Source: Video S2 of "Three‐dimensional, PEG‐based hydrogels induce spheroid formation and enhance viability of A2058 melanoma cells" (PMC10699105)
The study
The authors grow three human skin-derived cell lines on synthetic silylated-PEG hydrogels of differing network looseness, set by the mol% of bis-mono-ethoxysilane-PEG (mPEG), and test their response to the chemotherapeutic drug daunorubicin. Images are analysed with a neural-network application that outlines multicellular aggregates ("spheroids").

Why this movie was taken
It follows A2058 human melanoma cells in a 15 mol% mPEG hydrogel after daunorubicin was added, at about 96 h of culture (IC50 dose, 2.5 µM in the viability assay). A companion movie shows a 10 mol% gel. Single panel of simple microscopic images, not Z-stacks, 5x objective with 2x tube lens. Single cells and spheroids coexist in the gel. The paper names no dye and does not explain the orange/yellow colour; daunorubicin itself fluoresces orange-red, so it may be the drug, but this is unsure. "F3" is probably the well label. Images were taken hourly for 22 h (23 frames); no clock is printed. Scale bar 200 µm.

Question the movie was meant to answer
What happens, if anything, to the number, size and appearance of the spheroids and the surrounding cells over time with daunorubicin?

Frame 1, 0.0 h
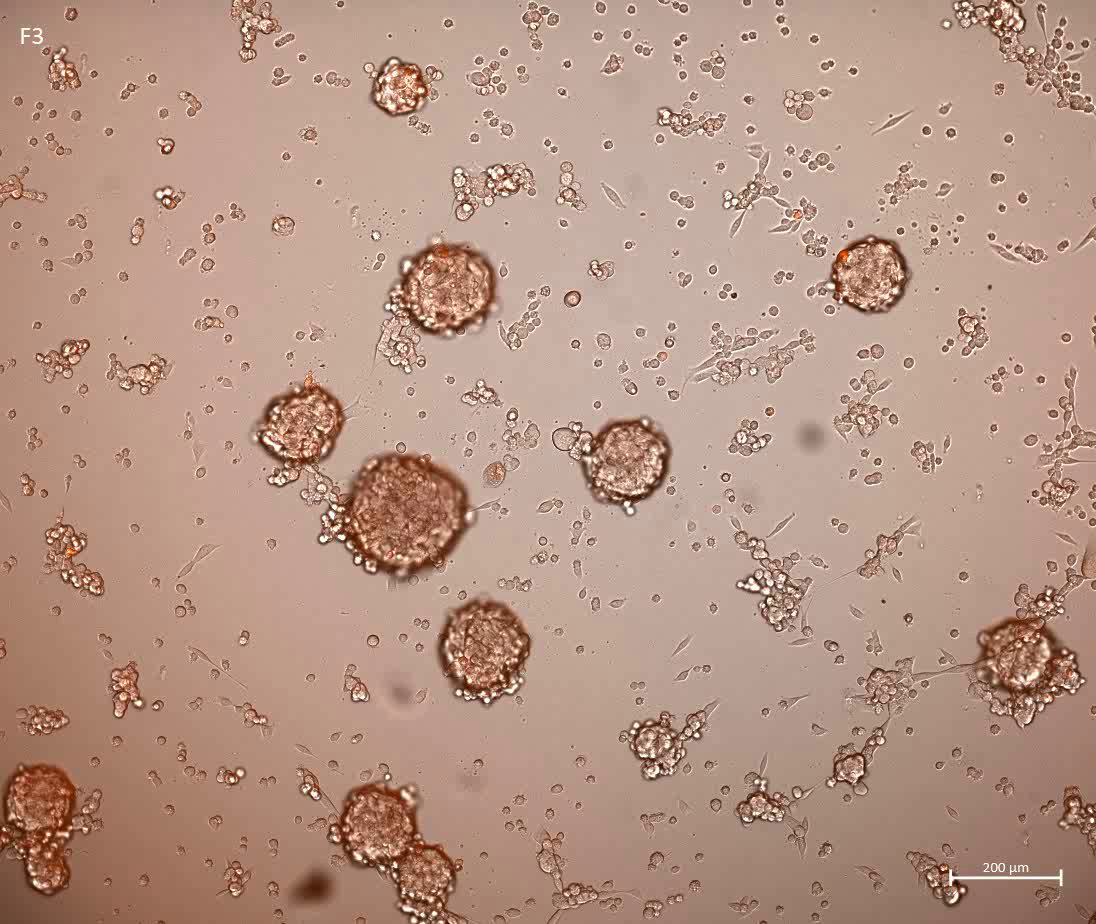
A2058 melanoma cells are living here in two social states, packed into spheroids or scattered as single cells and loose clusters. PEG generally offers cells little to grip, so cell-cell adhesion probably drives compaction, while matrix the cells secrete may help some of them spread. The experiment asks how each state withstands daunorubicin. This drug is known to intercalate into DNA and trap topoisomerase II, leaving double-strand breaks that can arrest cycling cells or trigger apoptosis, usually over hours to days. In a spheroid, outer cells normally meet the drug first, and slow-cycling inner cells may be less sensitive.

At the start, the population looks structurally intact. About a dozen spheroids, mostly 100 to 220 µm across, are dense, with well-defined rims studded by rounded cells that could be dividing, loosely attached or already dying. Spindle-shaped cells and thin processes, some extending from spheroid edges, suggest that part of the population is still adherent and probably motile. Many single cells are round, which alone does not show death, since weak adhesion would look the same. A few cells and spheroid patches carry a stronger coloured signal, possibly accumulated daunorubicin, but without a no-drug control it cannot be assigned.

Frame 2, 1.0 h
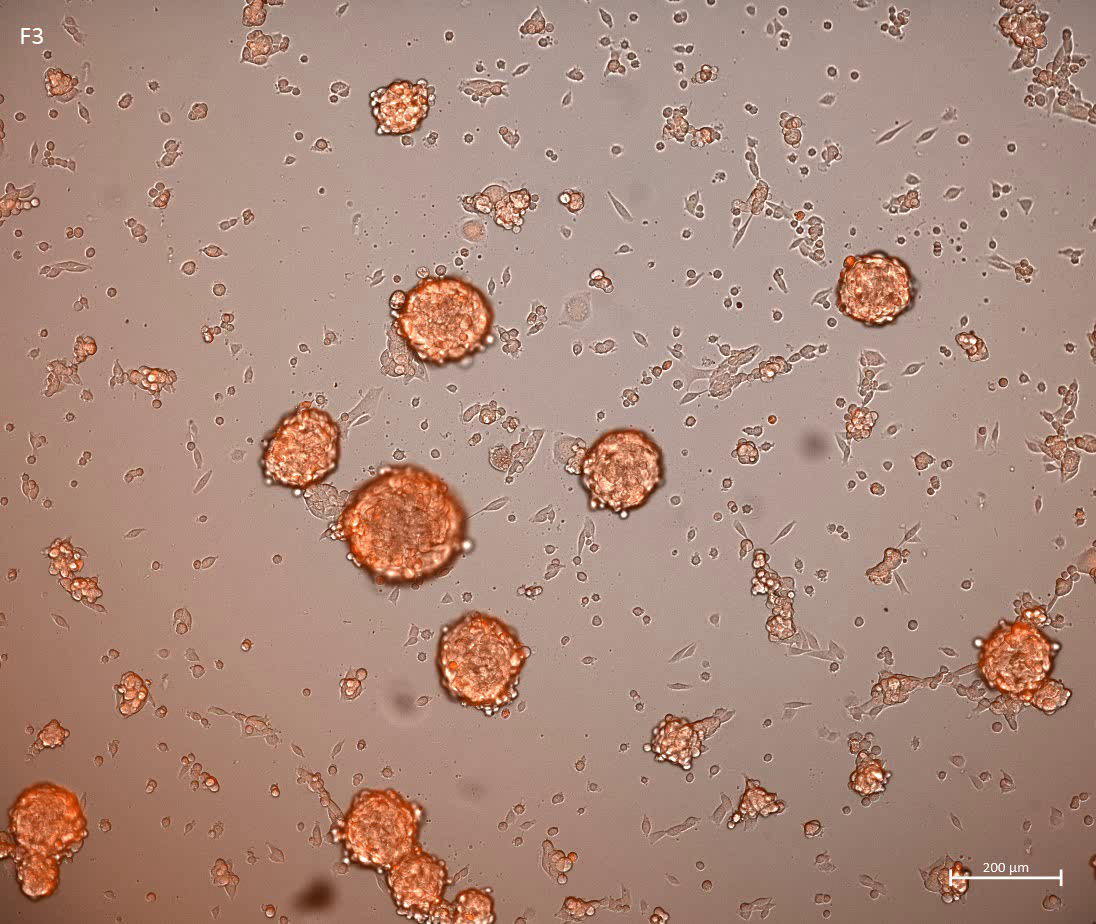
The melanoma cells are probably loading with daunorubicin. Within an hour the coloured signal rises in almost every spheroid and cluster while the gel between them does not brighten, which fits a drug concentrating inside cells. Daunorubicin is known to cross membranes passively and bind DNA, so uptake this fast is plausible. In the largest spheroid the periphery is stronger than the centre, as expected if outer cells take up the drug before it penetrates, although thickness and focus also shape this pattern. Isolated cells look fainter, perhaps only because they are thin.

The cells show no collapse yet. Many have become spindle-shaped or polygonal, several loose clusters have tightened, and fewer rounded cells stud the spheroid rims, having probably flattened, joined neighbours or detached. So many of the rounded cells were probably living and weakly attached, perhaps recovering from handling. Spheroid size and number hold, consistent with uptake preceding visible DNA-damage effects.

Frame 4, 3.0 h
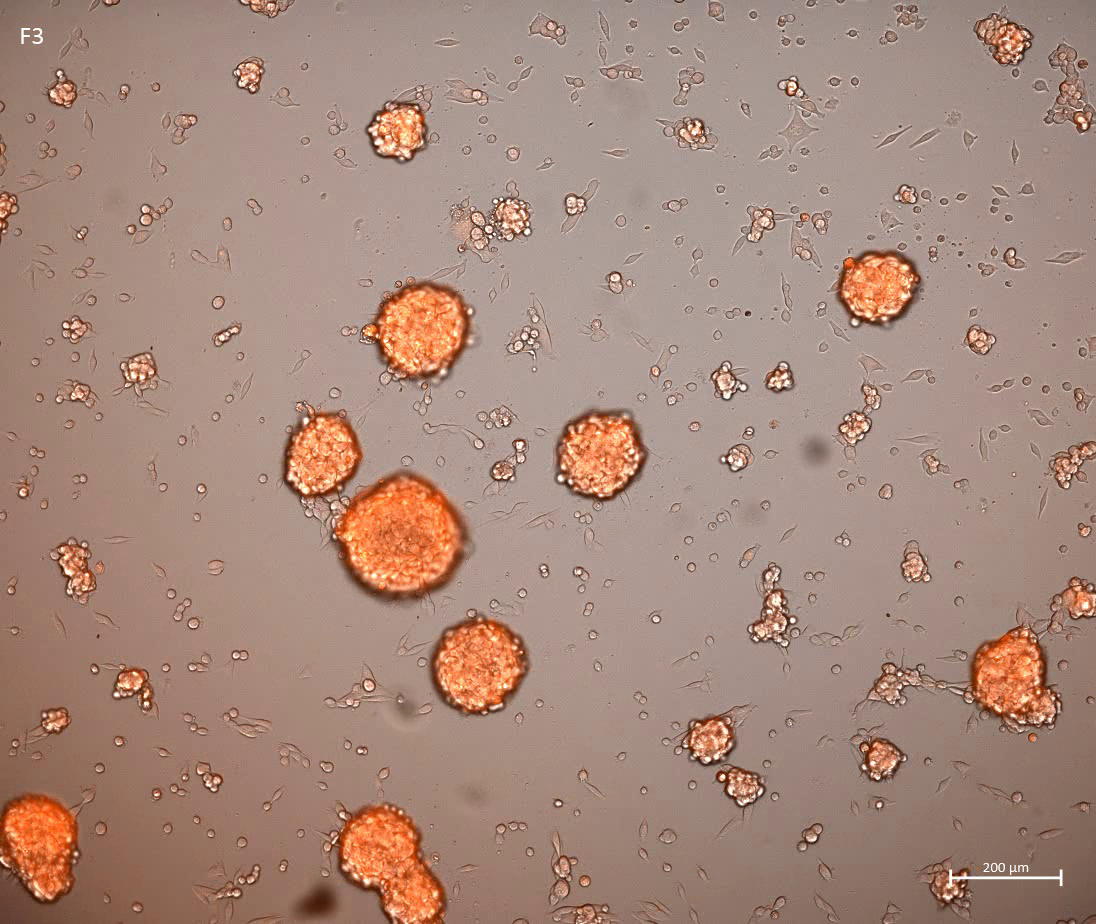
The melanoma cells keep accumulating the signal, probably daunorubicin, while their aggregates still behave like living, cohesive tissue. In most mid-sized spheroids the interior now nearly matches the rim, but the largest keeps a weaker core. That fits inward penetration slowed by binding in the outer cells, although thickness and focus could contribute.

Touching spheroids are merging: the two lobes of one pair now share an almost continuous outline, and another spheroid has drawn in its small neighbour. Such smoothing is typical of adhesive cells rearranging to reduce exposed surface, so cadherin-type contacts and actomyosin tension probably still work. Several spheroids have shifted by about 40 to 50 µm in different directions, which argues against stage drift and suggests they are loosely held, perhaps pulled by attached cells.

Many flat, chain-like groups have contracted into compact clusters of rounded cells. This could be continued aggregation or early drug-induced loss of spreading. Spindle cells persist, and no spheroid is breaking up.

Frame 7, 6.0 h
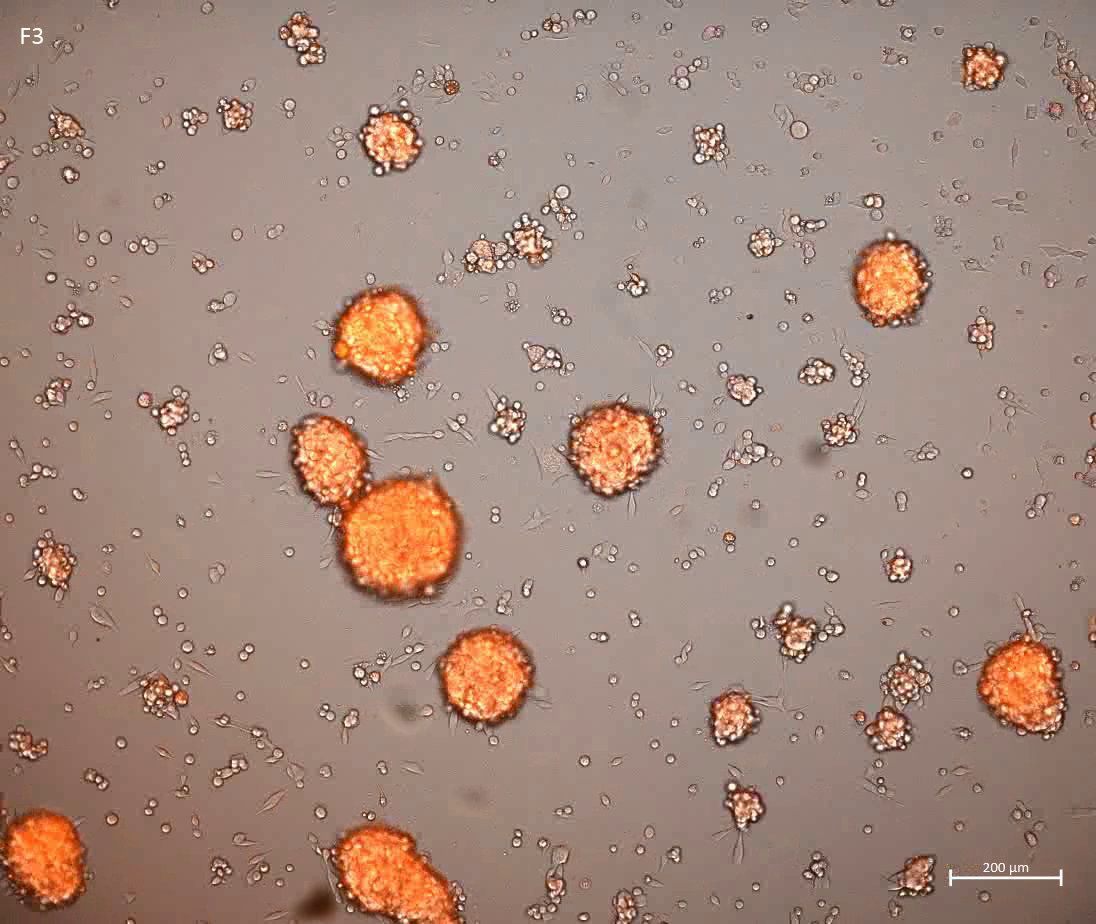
The melanoma cells outside the spheroids are losing their spread shape, while the spheroids hold together. Hour by hour, spindle and polygonal cells give way to round singles and pairs, and small clusters become grape-like, with each cell bulging separately. Isolated cells rounding without meeting neighbours favours weakening matrix adhesion over aggregation alone, probably early drug stress. Mitotic rounding could explain some cells but hardly so many at once. Few cells are visibly fragmenting, so this is not yet widespread death; a few small, intensely signal-bearing cells may be dying.

In the largest spheroid the weaker core has filled in, consistent with slow inward penetration of daunorubicin, although the overall colour balance also shifted. Spheroid cells still pull together: the fusing pair's waist is shallower, another spheroid has rounded up its tail, and the largest now touches its oval neighbour. Cell-cell adhesion and contractility thus seem to outlast spreading. Spindle cells still fringe several rims, so the loss is incomplete.

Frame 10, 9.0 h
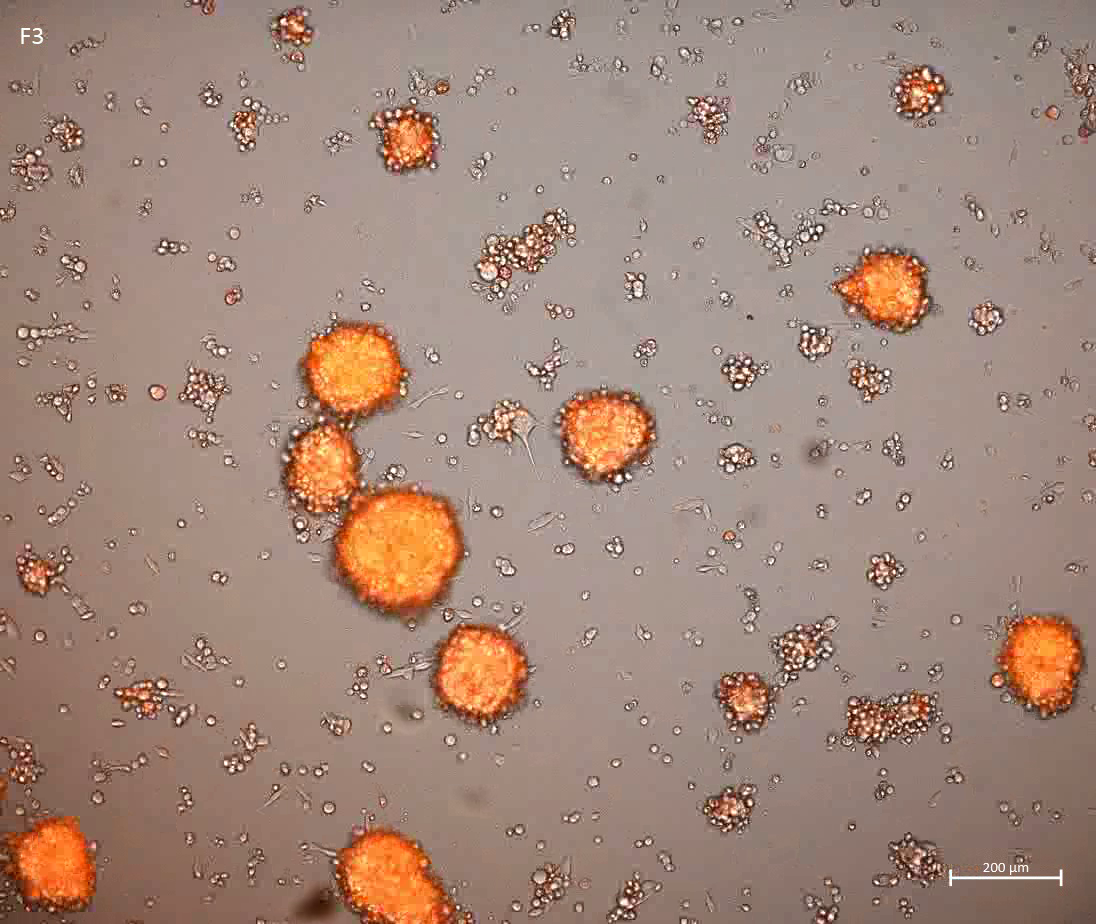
The melanoma aggregates still stick on contact, while fewer cells outside them stay spread. Two sets of small clusters have each joined into a lumpy, elongated mass. The upper spheroid has travelled about 75 µm to lie against its oval neighbour, which still abuts the largest. One focal plane cannot show whether these three adhere or only overlap at different depths. Traction from attached cells may pull aggregates through a loose gel.

The oval and largest spheroids stay distinct after three hours in contact, and the new masses remain rows of bulging round cells. Weak contact or drug-impaired contractility could explain this, but three hours may simply be too short for fusion.

Spindle fringes have retracted from several rims, extending the loss of spreading. It is not universal: one large flat cell beside the central spheroid has elongated, reached a small cluster and kept a long trailing process, so it is alive and motile.

Spheroid signal rises only modestly now, unlike the steep gain of the first hours, so drug loading may be nearing its limit, although the display is also close to saturation.

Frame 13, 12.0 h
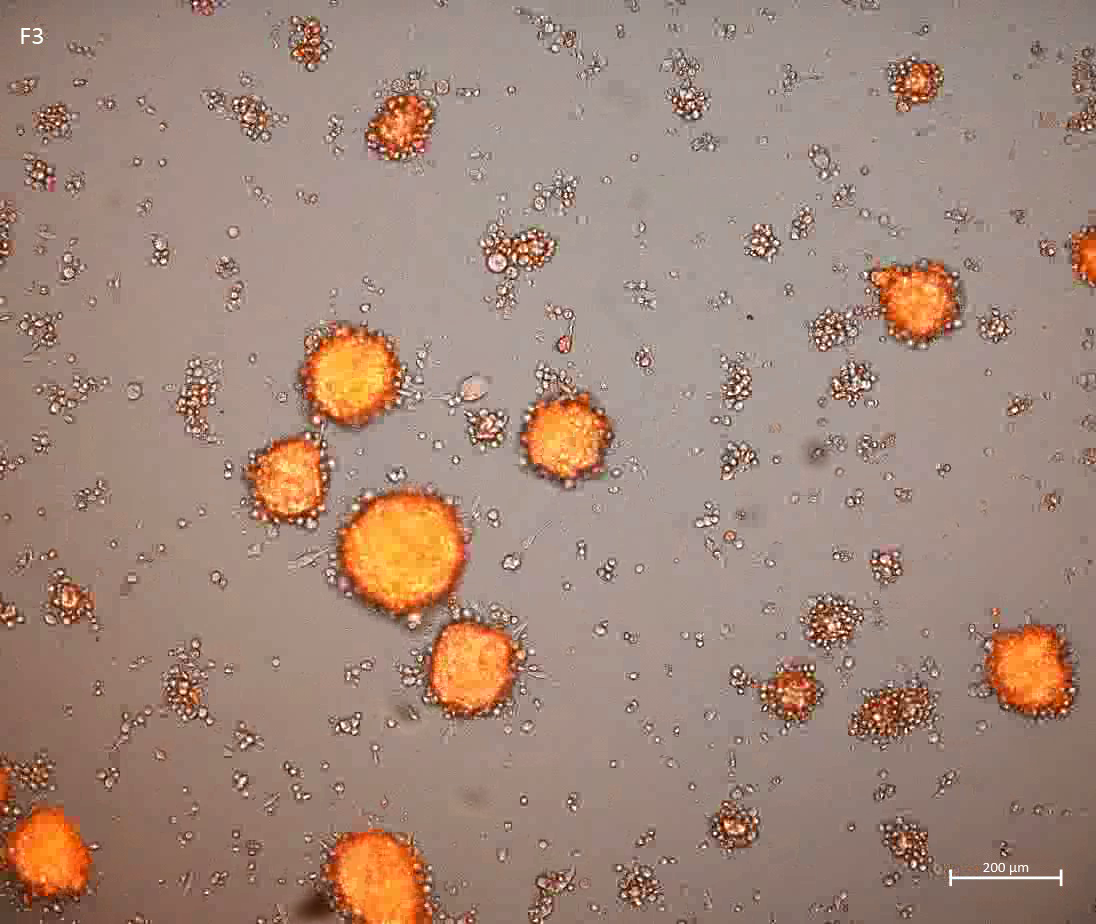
The melanoma spheroids are changing partners while their surface cells loosen. The oval spheroid has pulled clear of the largest one and moved about 65 µm, but it stays tethered to the upper spheroid, its edge tapering to a point at the link. So its contact with the largest was weak, or the two overlapped at different depths, whereas the link to the upper spheroid probably carries load.

Young aggregates still remodel: the two-lobed mass has compacted toward one oval, and a branched chain has contracted into separate tight clusters. At least these cells therefore keep working adhesion and contractility after half a day of drug.

Rounded cells now bead the upper, oval and largest spheroids more densely. Drug-stressed outer cells losing adhesion is plausible, but arriving single cells or a focus shift could contribute. Cores show no clear shrinkage and their signal is nearly level.

The large flat cell has left its cluster, lost its long process and become ovoid, so it is still motile but less spread. Another spheroid drifts in at the edge of the field, so the visible number is not set by the drug alone.

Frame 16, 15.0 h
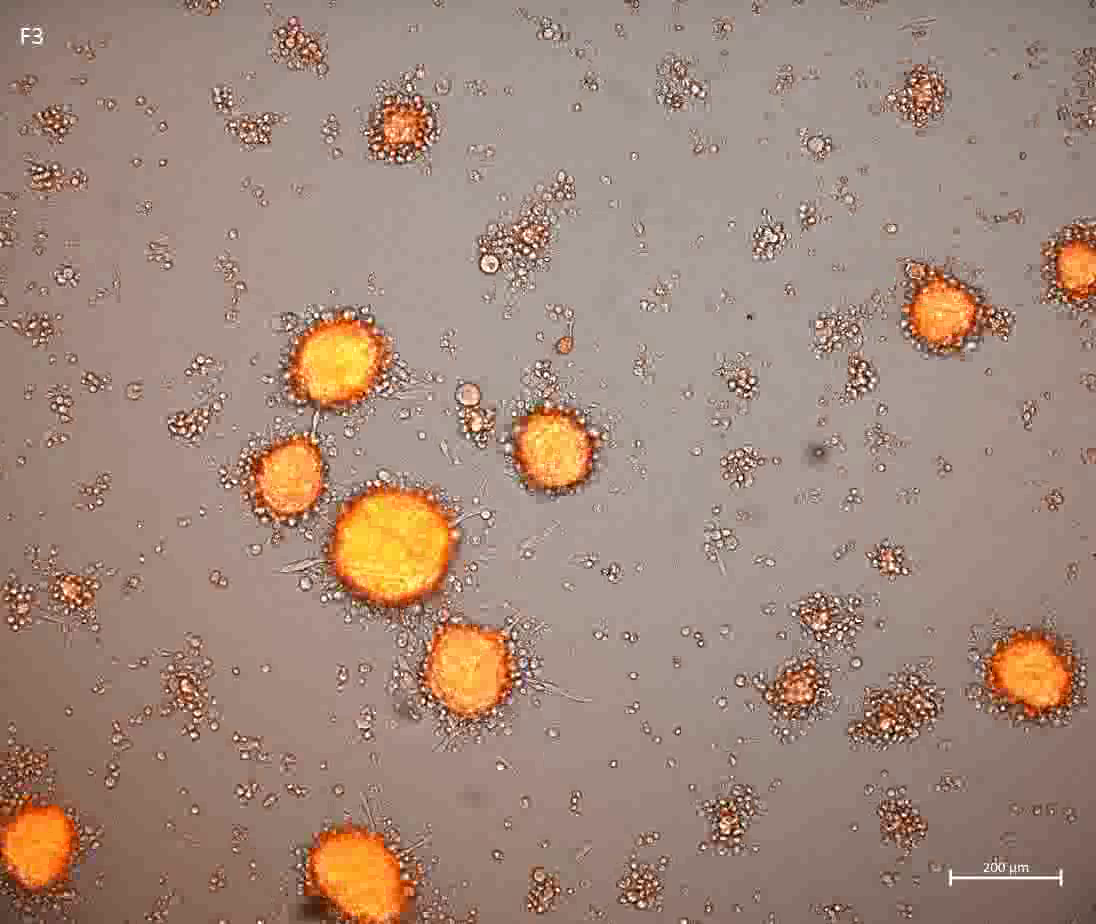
The spheroids are probably shedding their outer cells while their cores stay compact. Halos of separate round cells thicken over the three hours as some cores contract. The small upper core loses nearly a fifth of its width and the upper right-hand one a little under a tenth, while the central and right-hand ones narrow by less and the largest does not change. Paired core loss and halo gain favours detachment over arriving cells, although focus may contribute. Drug-weakened adhesion in the most exposed cells is a likely cause. Small aggregates also loosen, and the top-right one loses its dense core and much of its signal, perhaps simply because fewer cells overlap.

Spreading is not lost, however: cells at the rims of the lower and bottom spheroids extend long, thin processes, one reaching about 100 µm outward. Some shed cells may therefore be migrating rather than dying.

The large flat cell rounded up against its cluster by 13 h and stayed there. Its signal rose at 13 and 14 h and fell back by 15 h, so brightening in such a cell need not last. Mitosis, stress and early death all remain possible.

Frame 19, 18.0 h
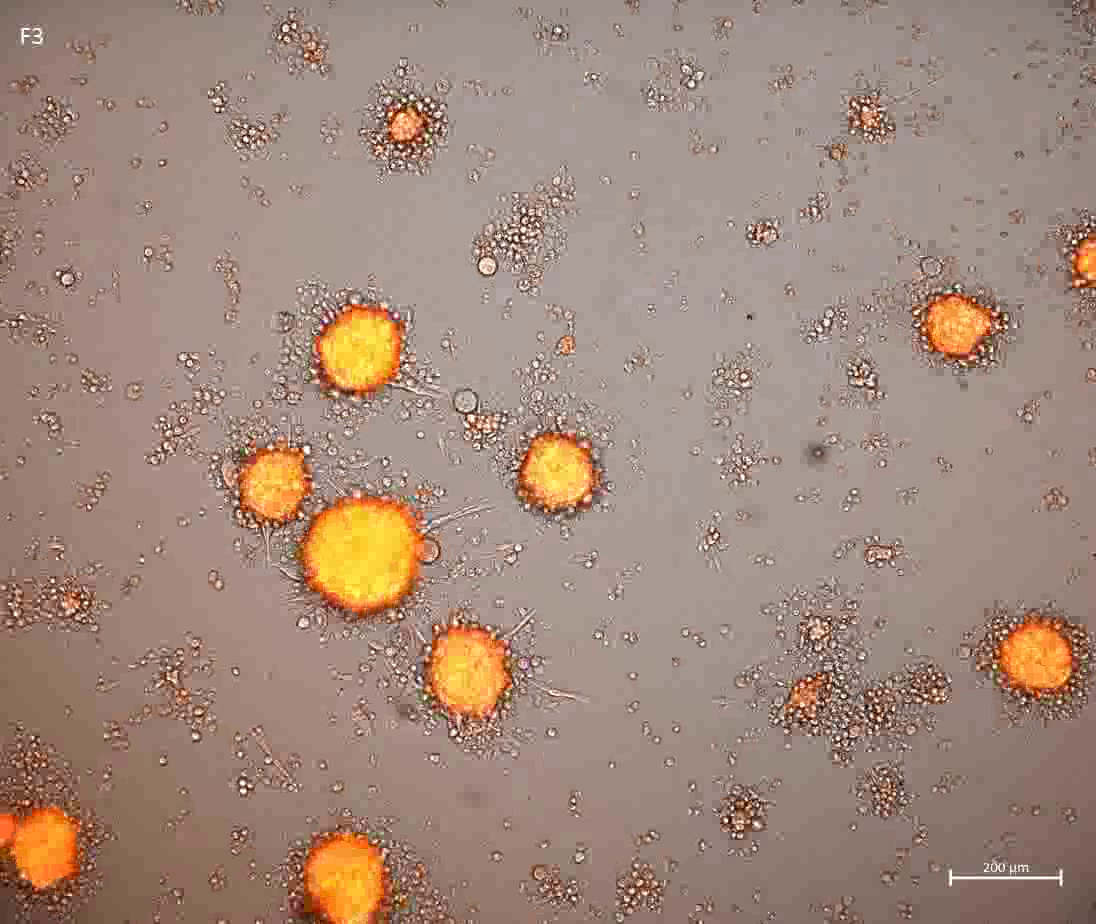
Shedding continues and depends on aggregate size. The small upper spheroid's core loses about another fifth of its width since 15 h, mid-sized cores mostly lose about 3 to 7%, and the largest barely shrinks. Looser clusters spread into clouds, and three neighbours near the right-hand spheroid now run together into one. As the upper spheroid moves aside, many halo cells stay behind, supporting real detachment over a focus effect.

The link between the upper and oval spheroids stretches as their centres separate from about 225 to 285 µm, then disappears. The oval's pointed tip rounds up, suggesting the link carried tension. The largest spheroid has also moved about 50 µm, away from the central one, and new long processes at its edge show that some rim cells remain alive and can still spread.

Some very large single cells change appearance. The once-motile flat cell stays round for about five hours without dividing, which makes normal mitosis unlikely; it is textured until 17 h and pale with a thin rim at 18 h. A similar cell beside the upper right-hand spheroid also pales. Swelling, membrane failure or a focus change could do this, so one pale time point does not establish death. A rounded body about 40 µm across appears at the largest spheroid's edge at 16 h; it could be a swollen cell or a giant bleb.

